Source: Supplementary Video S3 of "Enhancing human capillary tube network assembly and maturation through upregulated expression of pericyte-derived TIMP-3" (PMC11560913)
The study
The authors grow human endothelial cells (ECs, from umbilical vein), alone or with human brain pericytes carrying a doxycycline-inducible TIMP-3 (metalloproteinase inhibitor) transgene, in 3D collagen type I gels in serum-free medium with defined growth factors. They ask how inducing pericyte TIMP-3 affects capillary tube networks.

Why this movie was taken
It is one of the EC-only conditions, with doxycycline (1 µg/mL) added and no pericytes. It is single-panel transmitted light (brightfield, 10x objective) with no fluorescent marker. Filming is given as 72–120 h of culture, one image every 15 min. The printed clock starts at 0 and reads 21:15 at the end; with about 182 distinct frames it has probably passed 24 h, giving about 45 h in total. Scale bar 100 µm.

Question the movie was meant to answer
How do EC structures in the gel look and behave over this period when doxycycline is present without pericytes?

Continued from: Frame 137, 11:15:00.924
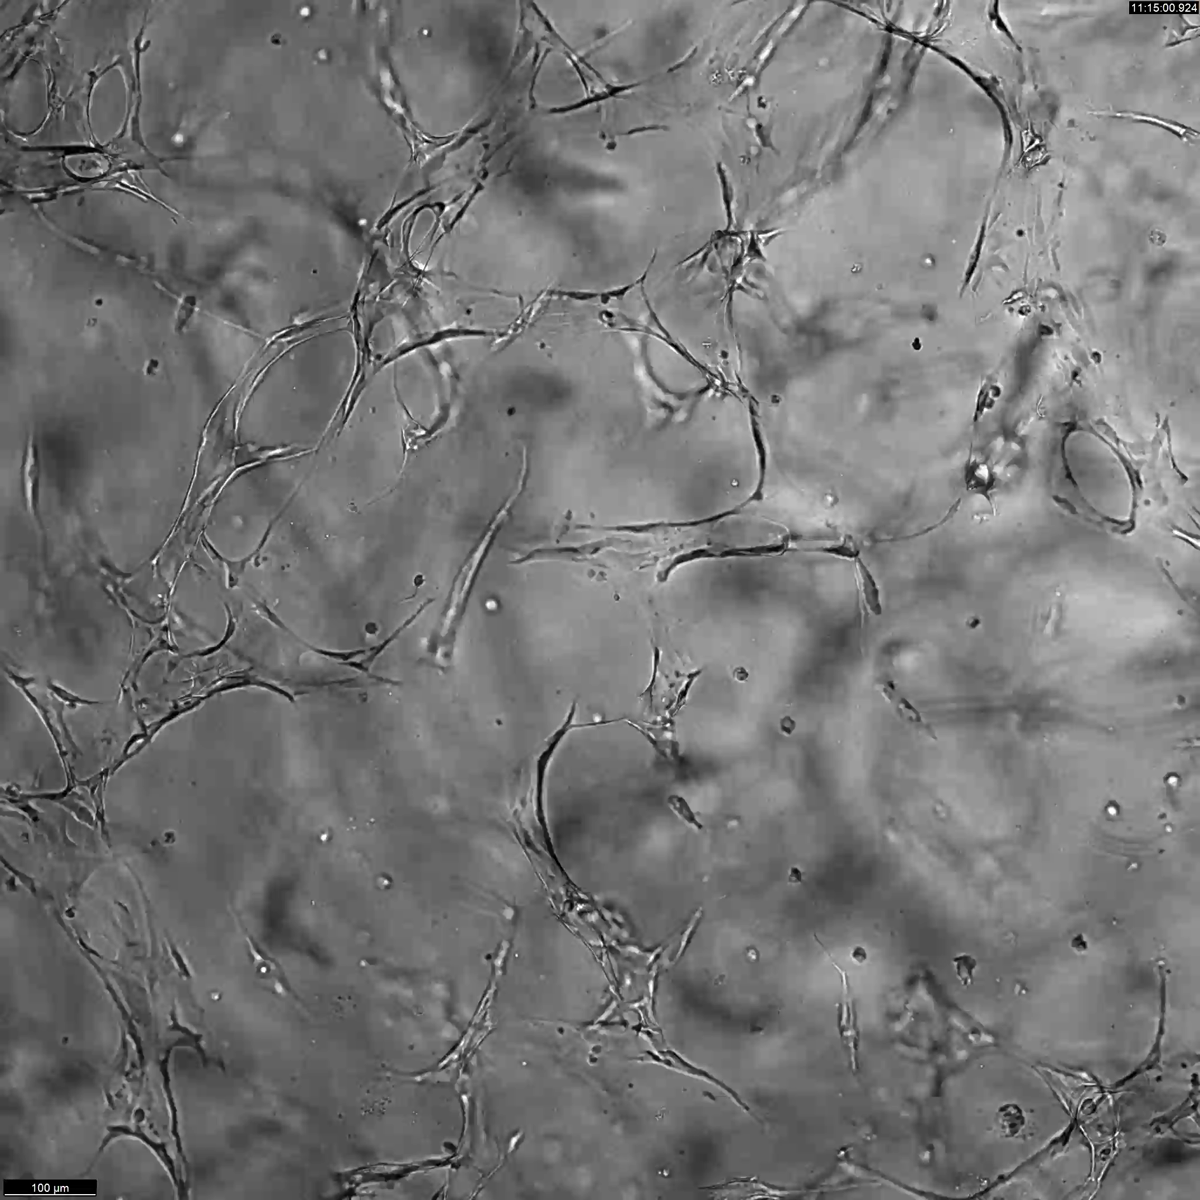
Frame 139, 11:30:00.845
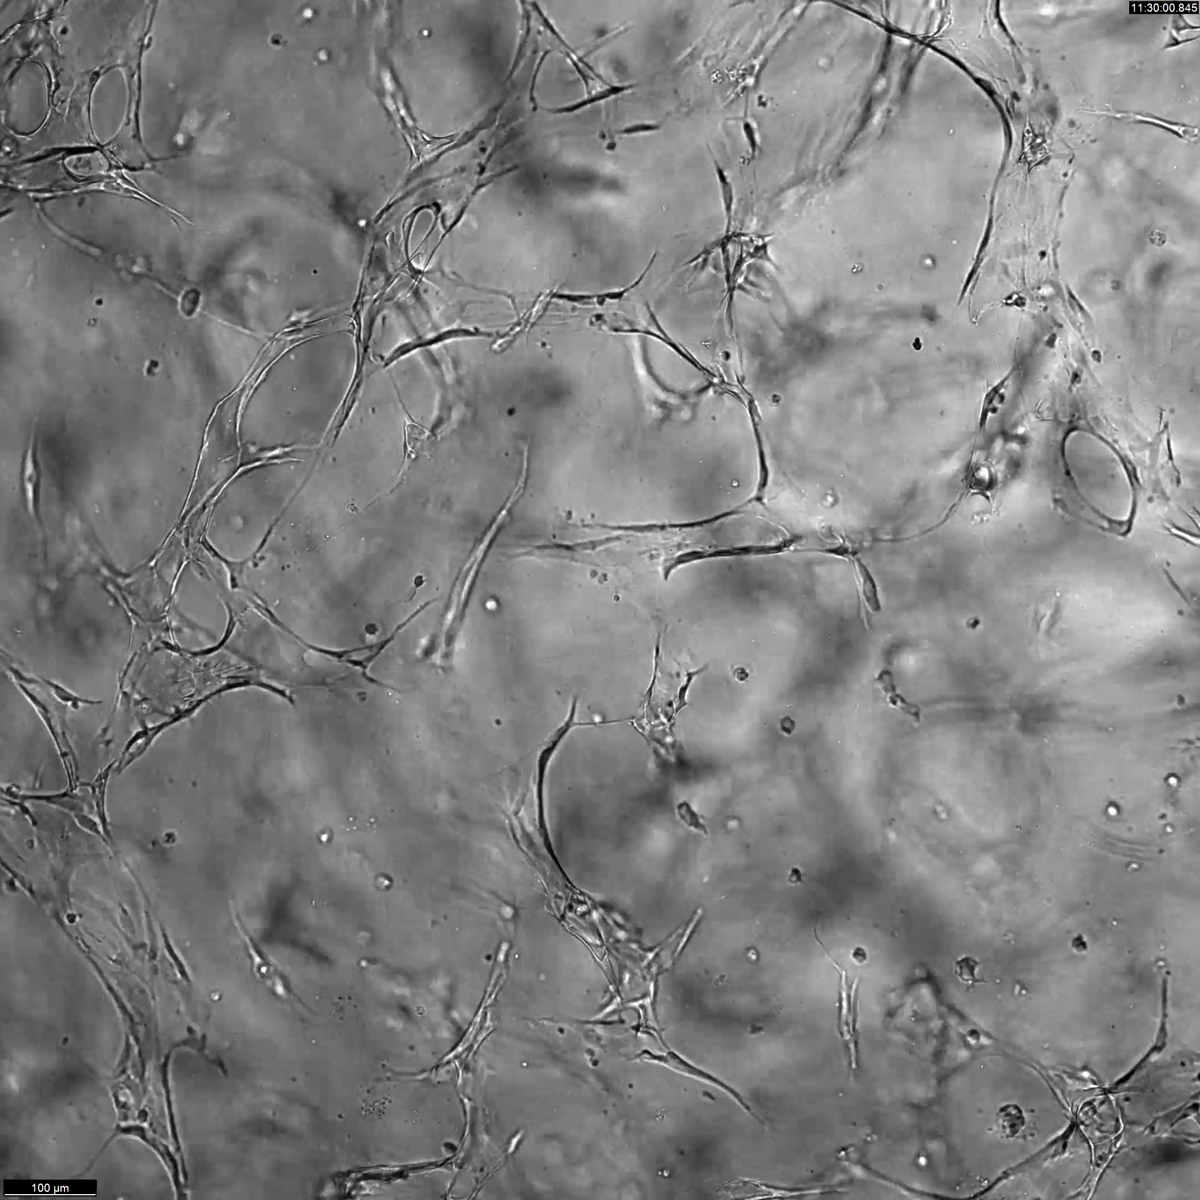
The ECs keep the central tube's smooth dome but quickly undo what lay beside it: within 15 minutes the clean parallel walls give way to a ragged, narrower profile, while the dome's thin arc remains above the tube. The parallel-walled segment was therefore not a stable lumen. The dome's persistence leaves a fluid-filled space possible, though a spread cell sheet would look much the same. At the same site, the strand coming down from above sends thin processes toward the tube and appears to touch it.

On the left, ECs appear to complete a small oval beneath the loop, and the neighbouring V-shaped strand now reaches the loop's base. The right-hand ring stays closed. Above it, a long strand's tip grows a hooked process toward a granular cluster.

Several isolated ECs shorten or round up, and the one at upper left becomes a compact ball, probably through actomyosin contraction. The network keeps probing and reconnecting without visibly stabilizing.

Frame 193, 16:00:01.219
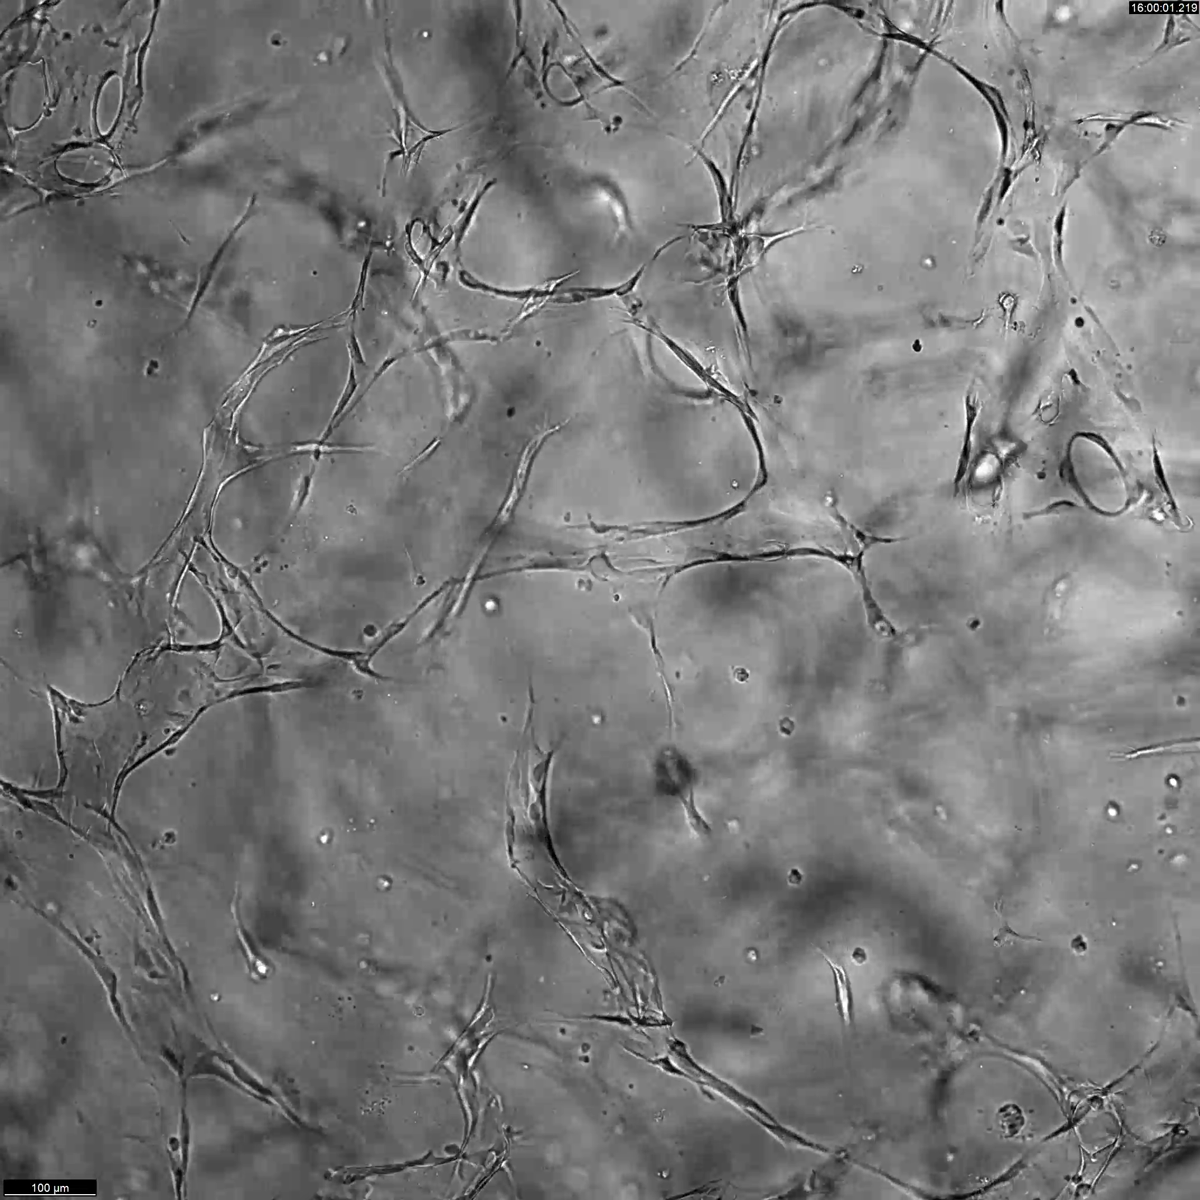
The ECs are rerouting the network: they build several long links while an established trunk comes apart. The central tube regains its left limb, now running continuously into the lower-left V-shaped cells and reversing the earlier separation. The upper wall of the central loop reaches the spiky cluster, and the sprout below the lower arch extends about 100 µm to meet the strand at lower right. Meanwhile, the oblique trunk above the left loop disappears during the first half, and that loop's right limb now ends blindly.

The thread left from the right-hand cord is finally lost late here, leaving a short branched stump. The cluster beside the lower arch loses its thin bridge to the arch early, but sends a strand up to the central tube instead. That strand lets go at about 15 h, and the cluster rounds into a compact body with the strand still trailing, probably through actomyosin contraction.

The right-hand ring stays closed. Paired walls now line the lower arch, perhaps a lumen. Doxycycline clearly has not prevented sprouting or reconnection, but durable links remain few.

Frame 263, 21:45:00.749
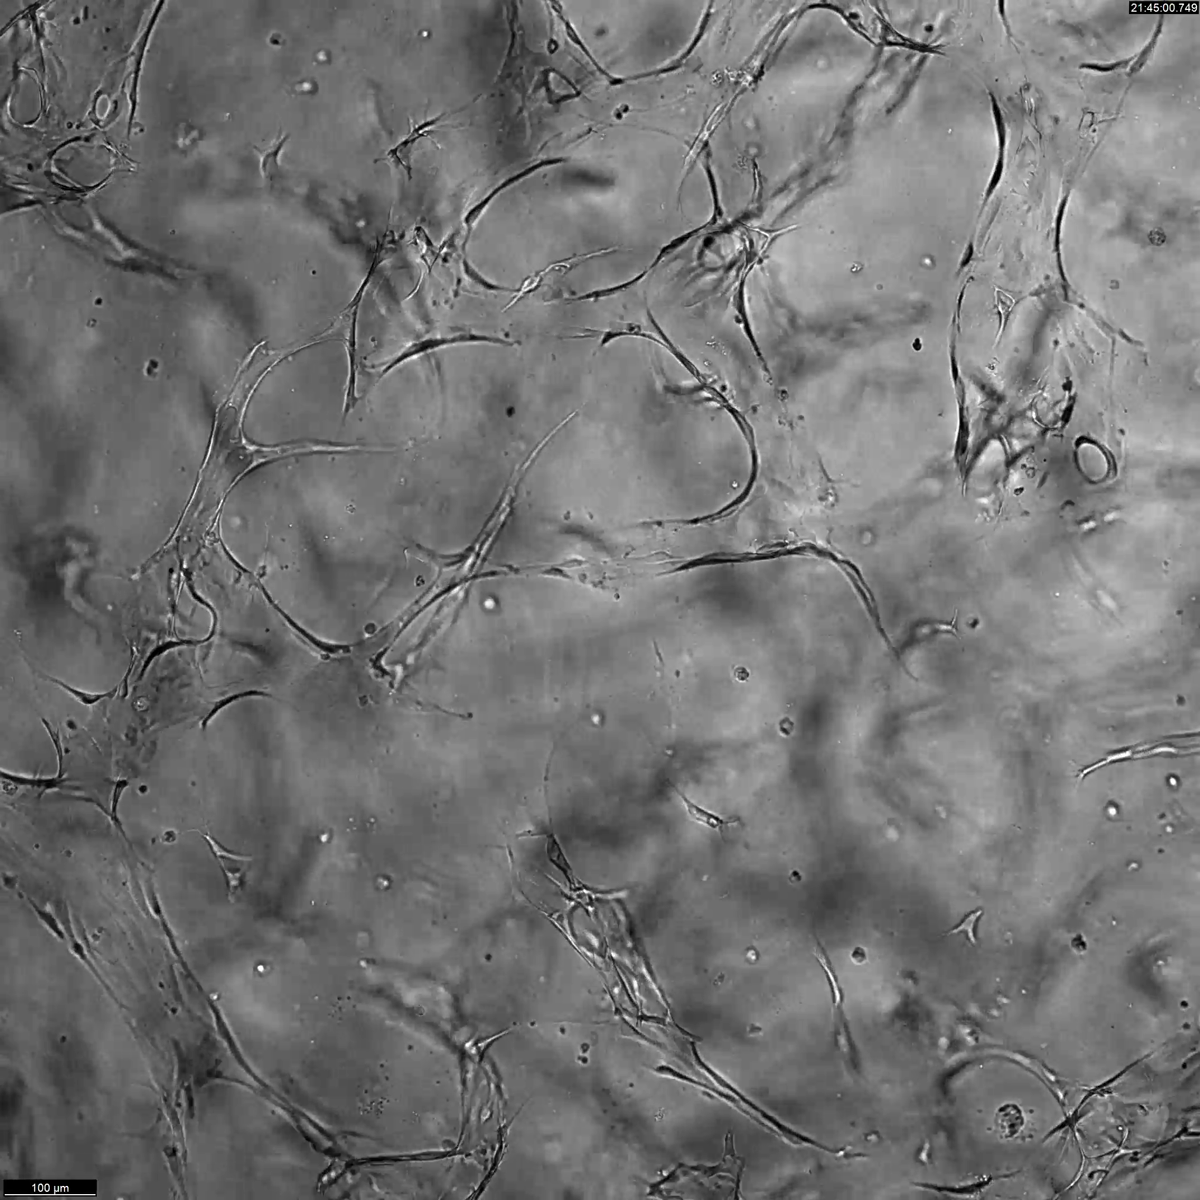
The ECs on the right are assembling the widest tube-like structure so far, while links elsewhere fail. The strand from the upper arch gradually grows down to meet the short upright one below, making a long wall opposite an existing parallel border. The space between them, roughly 80–100 µm, may be a lumen; in other co-cultures pericytes keep tubes narrower, but brightfield cannot show that this one is sealed. Its upper end has meanwhile lost its link to the arch. Beside it, the closed ring steadily shrinks yet stays smooth and intact, probably by contraction or fluid loss.

The central tube's forked right end becomes one curved sprout, whose tip approaches an isolated EC. The lower-left trunk reaches the cluster at its right. Late on, the lower arch's upper part retracts by about 100 µm, leaving a thin fibre, so the paired walls there were not a durable lumen; its sprout also loses its lower-right partner. Doxycycline-exposed ECs still rebuild, without settling.

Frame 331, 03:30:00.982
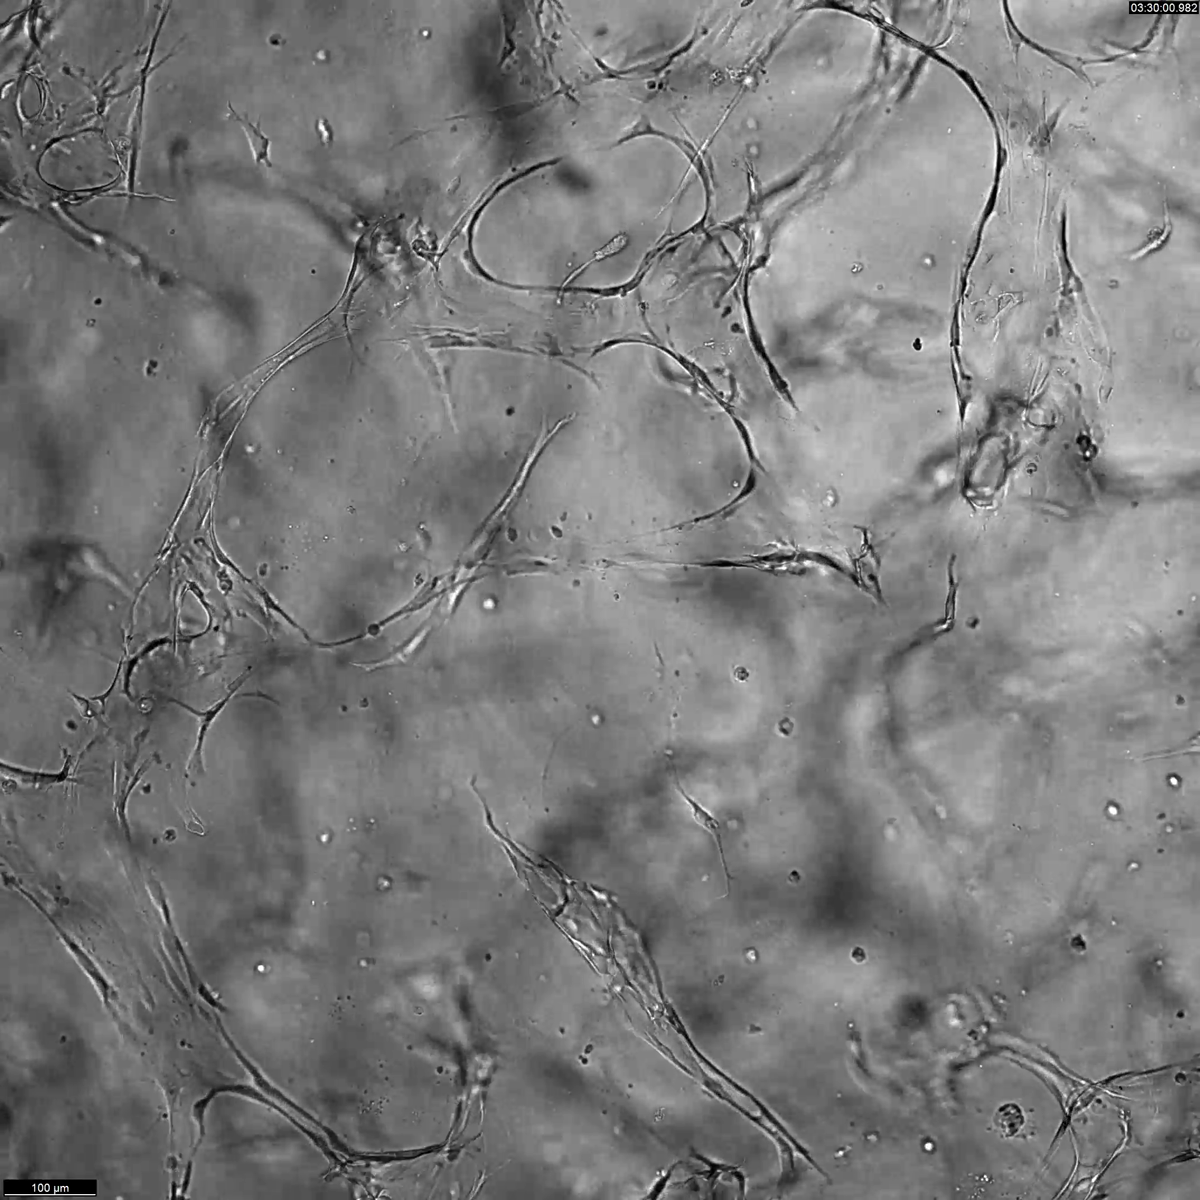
The ECs are simplifying the network, merging or sealing some spaces while smaller structures collapse. About 27.5 h into filming (the clock has passed midnight), the right-hand ring has shrunk steadily and ended as a dark granular clump. Its earlier durability was therefore only temporary, and contraction, fluid loss or death of its cells could explain the collapse. The wide structure beside it fares better: its left wall rejoins the upper arch early and stays connected, though its opposite wall frays below, so a sealed lumen remains unproven.

The central loop closes into a smoother oval, and the arch segments below it bridge their gap. On the left, the process dividing the loop withdraws by mid-interval, joining two spaces into one. The central tube's right sprout retracts and grows a blunt, branched end, while the EC it had approached sends out an upright process, so that contact failed to hold.

Actomyosin tension probably rounds well-connected walls and pulls weak links apart. ECs remain active with doxycycline.

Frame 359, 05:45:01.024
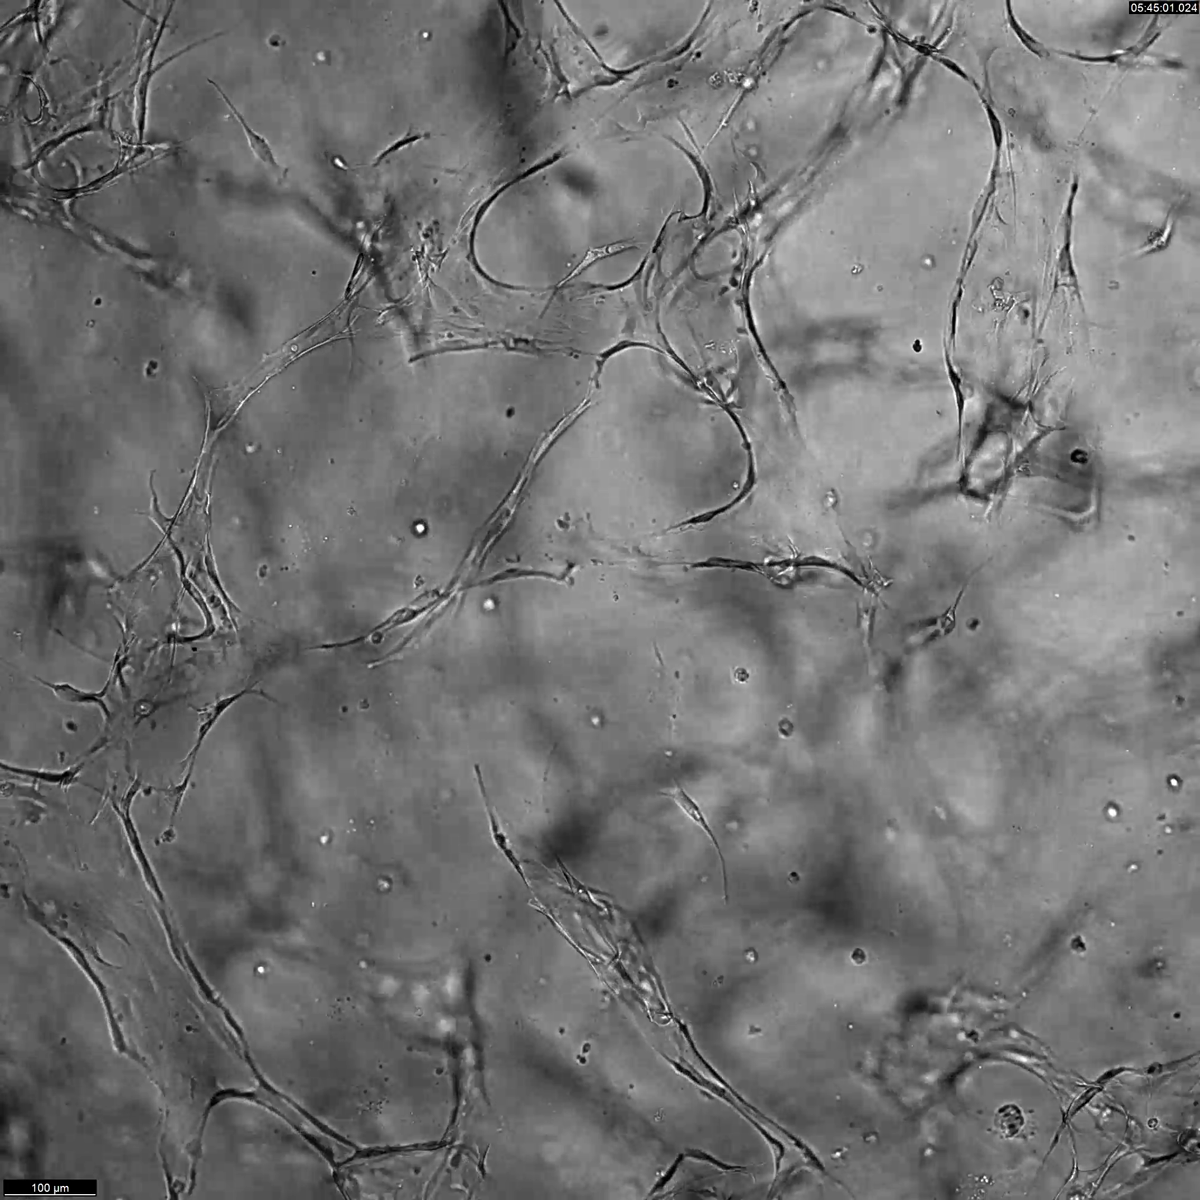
The ECs shift the central tube's connections upward as its older sideways links fail. Its upright branch keeps its free tip for most of the interval, then late on reaches the arch beneath the central loop, making one long diagonal strand. By the end the rightward sprout has separated at its thin base, and the left limb no longer reaches the lower-left cells. The new anchor may have redirected actomyosin tension, but the order alone does not prove it caused the breaks.

The sprout's far end extends a process downward from early on, while the nearby EC tilts and drops its upright extension. They now converge, perhaps renewing contact, though depth overlap is possible.

The central loop's smoother oval proves temporary: its upper gap widens and its right side kinks, while the cell inside stretches along the lower wall. At right, the collapsed ring's clump compacts into a dark round body, which favours cell death. The wide structure's left wall persists.

